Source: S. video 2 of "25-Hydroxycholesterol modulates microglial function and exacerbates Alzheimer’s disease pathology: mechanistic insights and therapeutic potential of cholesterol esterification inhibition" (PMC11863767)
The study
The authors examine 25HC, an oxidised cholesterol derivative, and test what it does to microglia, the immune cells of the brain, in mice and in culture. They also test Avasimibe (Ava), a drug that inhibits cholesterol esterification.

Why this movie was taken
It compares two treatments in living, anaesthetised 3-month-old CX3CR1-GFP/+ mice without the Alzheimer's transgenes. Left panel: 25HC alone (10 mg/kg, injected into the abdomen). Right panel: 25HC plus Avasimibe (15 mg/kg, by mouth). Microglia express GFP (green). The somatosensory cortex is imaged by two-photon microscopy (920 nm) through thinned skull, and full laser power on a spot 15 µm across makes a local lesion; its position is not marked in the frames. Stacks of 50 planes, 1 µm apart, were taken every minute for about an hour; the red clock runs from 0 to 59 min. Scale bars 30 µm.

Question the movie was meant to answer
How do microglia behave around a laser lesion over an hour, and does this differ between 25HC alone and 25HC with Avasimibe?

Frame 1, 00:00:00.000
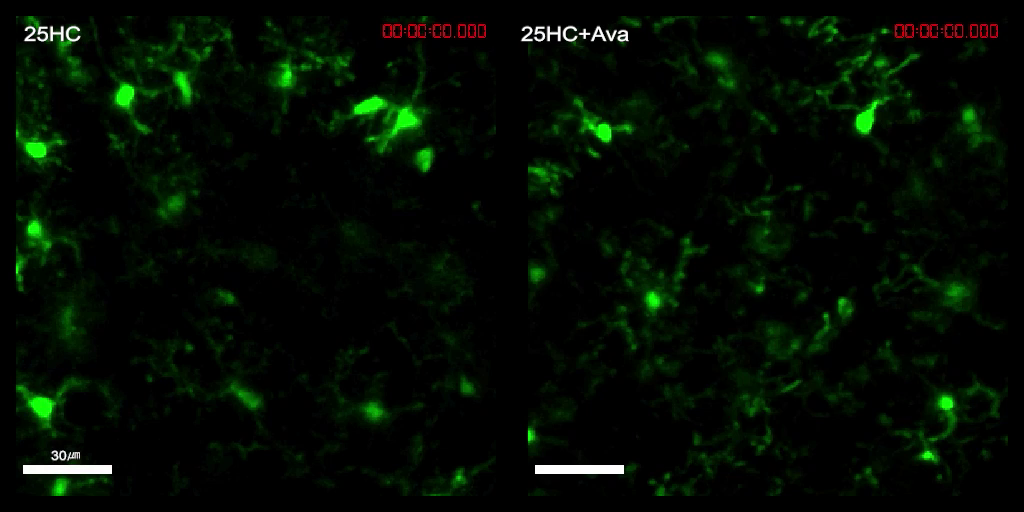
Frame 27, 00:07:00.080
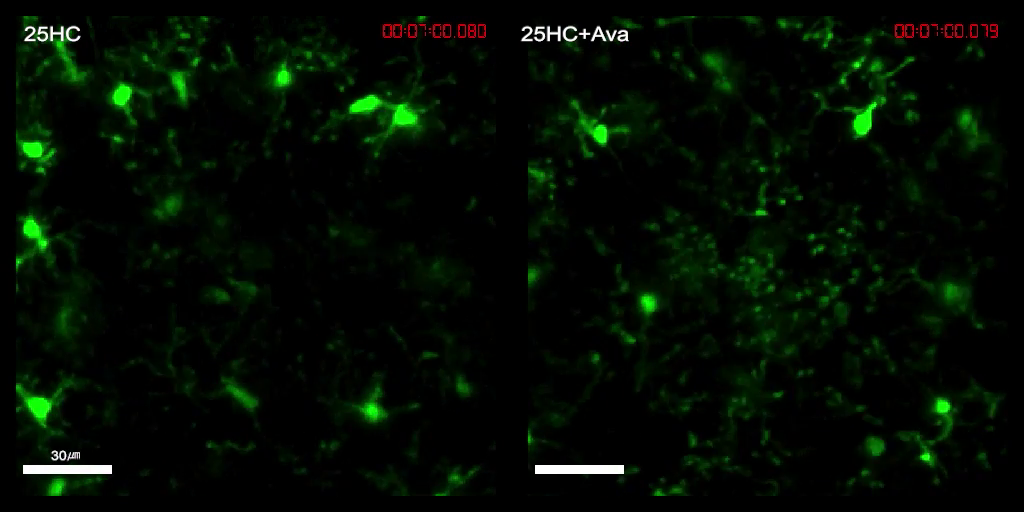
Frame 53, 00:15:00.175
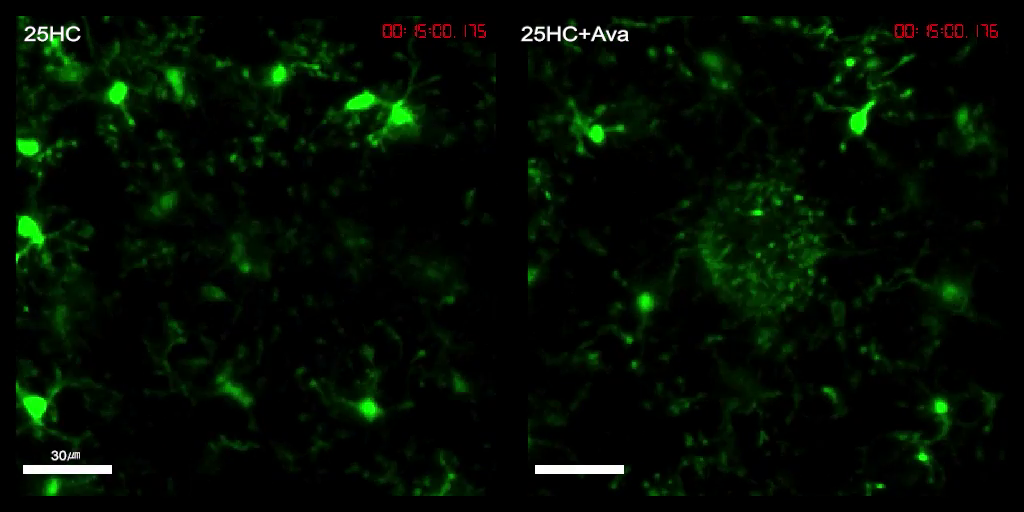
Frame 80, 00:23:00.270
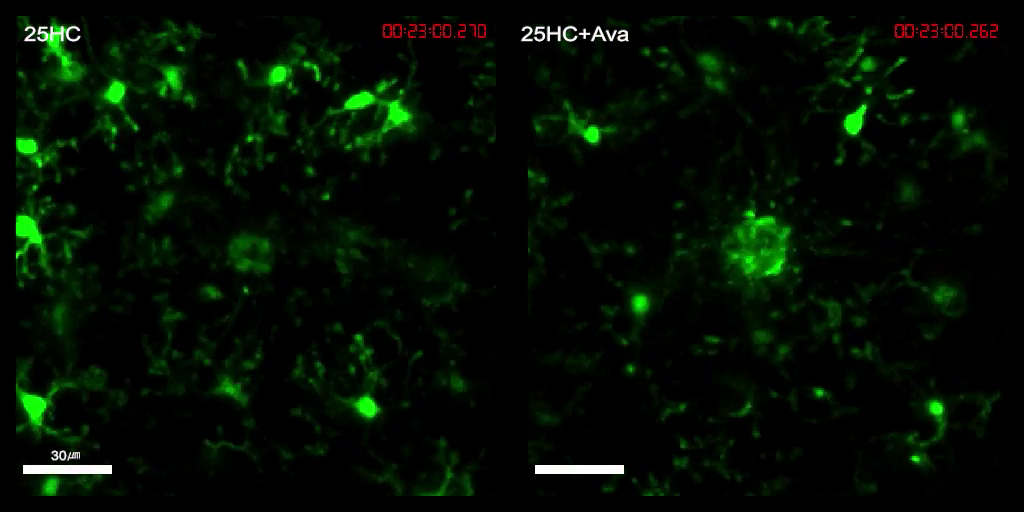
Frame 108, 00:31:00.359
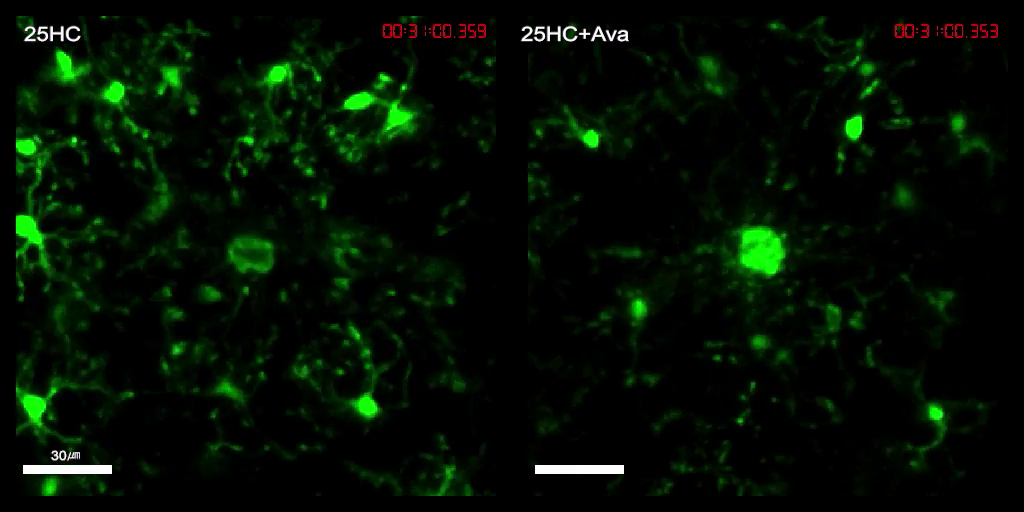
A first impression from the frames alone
Separate tufts merge into one round front that contracts in step. Seen: at 3-9 min tips form separate patches, one near the closest soma, one just below the lesion and others above and lateral. By 13-16 min they share one nearly circular outline far wider than the 15 µm spot, and it shrinks while staying round although the somata are unevenly spaced. Tips that began at different distances therefore end up at a common radius. Inference: tips may ride a concentration contour that moves inward as the source weakens or as tip ectonucleotidases degrade ATP/ADP, or leaders may slow until laggards catch up. Independent chemotaxis at one fixed speed would preserve the initial spread.

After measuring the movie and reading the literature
Microglial tips close on burn as round front
In one imaged field of mouse brain, separate groups of microglial process tips joined into one round front that closed on a laser burn, but the individual tips that could be followed did not draw level or wait for each other, so ordinary independent approach explains it as well as teamwork.

The tests that the coordination reading needs came out against it. If tips draw level, the same tips followed over several minutes should become more equal in distance from the burn. In five time windows with 12-14 tips each, spread was essentially unchanged in three and fell by 0.7 µm in two. If leaders wait, tracks should hold still and then go: 4 of 77 long tracks did, against 0-4 for six displaced centres. Speed showed no consistent dependence on distance. The decisive test, 3D tracks, cannot be run on this file.

What is seen is real. In the 25HC plus Avasimibe field, separate tufts of tips at 3-8 min become one outline by 11-14 min, a round disc at 15-19 min and a compact cluster by 23 min. Steadily inward tracks are commoner toward the lesion (23 of 77) than toward control points (10-17). The outer edge, measured in 12 sectors, goes from 33.5 µm with SD 6.3 at 4 min to 21.7 µm with SD 1.3 at 15 min and 9.5 µm at 24 min. Other sector choices and trackers give 2.4-4.5 at 15-16 min, and a synthetic front with constant spread stays flat. So the outline rounds up, while the tips that can be followed do not equalise.

The likeliest account is independent approach at similar speed, seen in projection, with an outline set by whichever tips trail in each direction. A toy model with fixed speed and similar starting distances gives a sector SD of 3.1 µm, near the looser measurements; with widely unequal starts it does not. Waiting out of the image plane is not excluded. The reader's concentration-contour and ectonucleotidase ideas are untested.

The full disc appears in one field. Two of six other panels show partial, dimmer fronts and none a full one, so nothing can be assigned to Avasimibe. The paper prints the disc in Fig. 5B without comment and plots only summed fluorescence.

A ring of processes closing on laser damage in vivo at constant velocity is already described (Sun 2019). Catch-up between processes is described at an agonist pipette and called much less obvious at laser lesions (Avignone 2015), in agreement with the tip result here. What remains is a single clear example of merging tufts, of low interest unless 3D tracks from the original stacks show waiting.

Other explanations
1. Selection of the outline (about 0.2): the outer edge is the trailing member of each sector; non-responders drop out, new tips appear, and leaders are hidden in the disc, so the outline can round while tips do not draw level. Fits the contrast between outline and tips; not tested directly.
2. True catch-up, leaders waiting (about 0.2). For: sector edge narrowing, waiting toy model gives SD 1.2, and Avignone 2015 saw it at a pipette. Against: 4 of 77 tracks against 0-4 in controls, and paired spread unchanged in 3 of 5 windows. Depth is missing, so waiting out of plane is not excluded.
3. Artefact of drift, saturation or repeats (about 0.05): checked, too small or too late.
Stopping at the lesion edge explains narrowing below about 10 µm only. An Avasimibe effect cannot be judged from one field.

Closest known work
Nearest: PMC6513965 (Sun 2019, opened). In vivo laser damage in CX3CR1-GFP mice; processes form a ring that closes at constant velocity, 1.6-2.6 µm/min. Same: round closing front. Differs: radially averaged, no test of merging tufts or of spread between tips.
PMC4634193 (Avignone 2015, opened): nearer processes start only after distal ones catch up, around a 2MeADP pipette in slices; much less obvious at laser lesions. Same idea as the catch-up reading, which my tip tests did not support here; the weak coordination they report at laser lesions agrees.
PMC6916289 (opened): sector-wise distance to the converging front, averaged. PMC4424843 (opened): tip speed to laser injury.
Left as new: only the description of tufts merging into a rounder outline in one field. Davalos 2005 was not found in the open set.

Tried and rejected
My first report put catch-up first at 0.55; withdrawn after the missing hold-then-go and paired-spread tests. I also withdraw 'a few inner bands held still and then joined': only 1 of 12 sector edges does so clearly, and others may be static structures, since 50 of 77 long tracks are still. Unconstrained edge detection picks resting arbours early on. Call-15 correlations share a measurement and were replaced with disjoint windows, which disagree after 13 min (-0.46 to 0.51; a check: 0.76-0.89). The mover filter above 0.5 µm/min excluded waiting tips, so a check classified all long tracks. Quantitative comparison of panels failed: too few trackable sectors early.

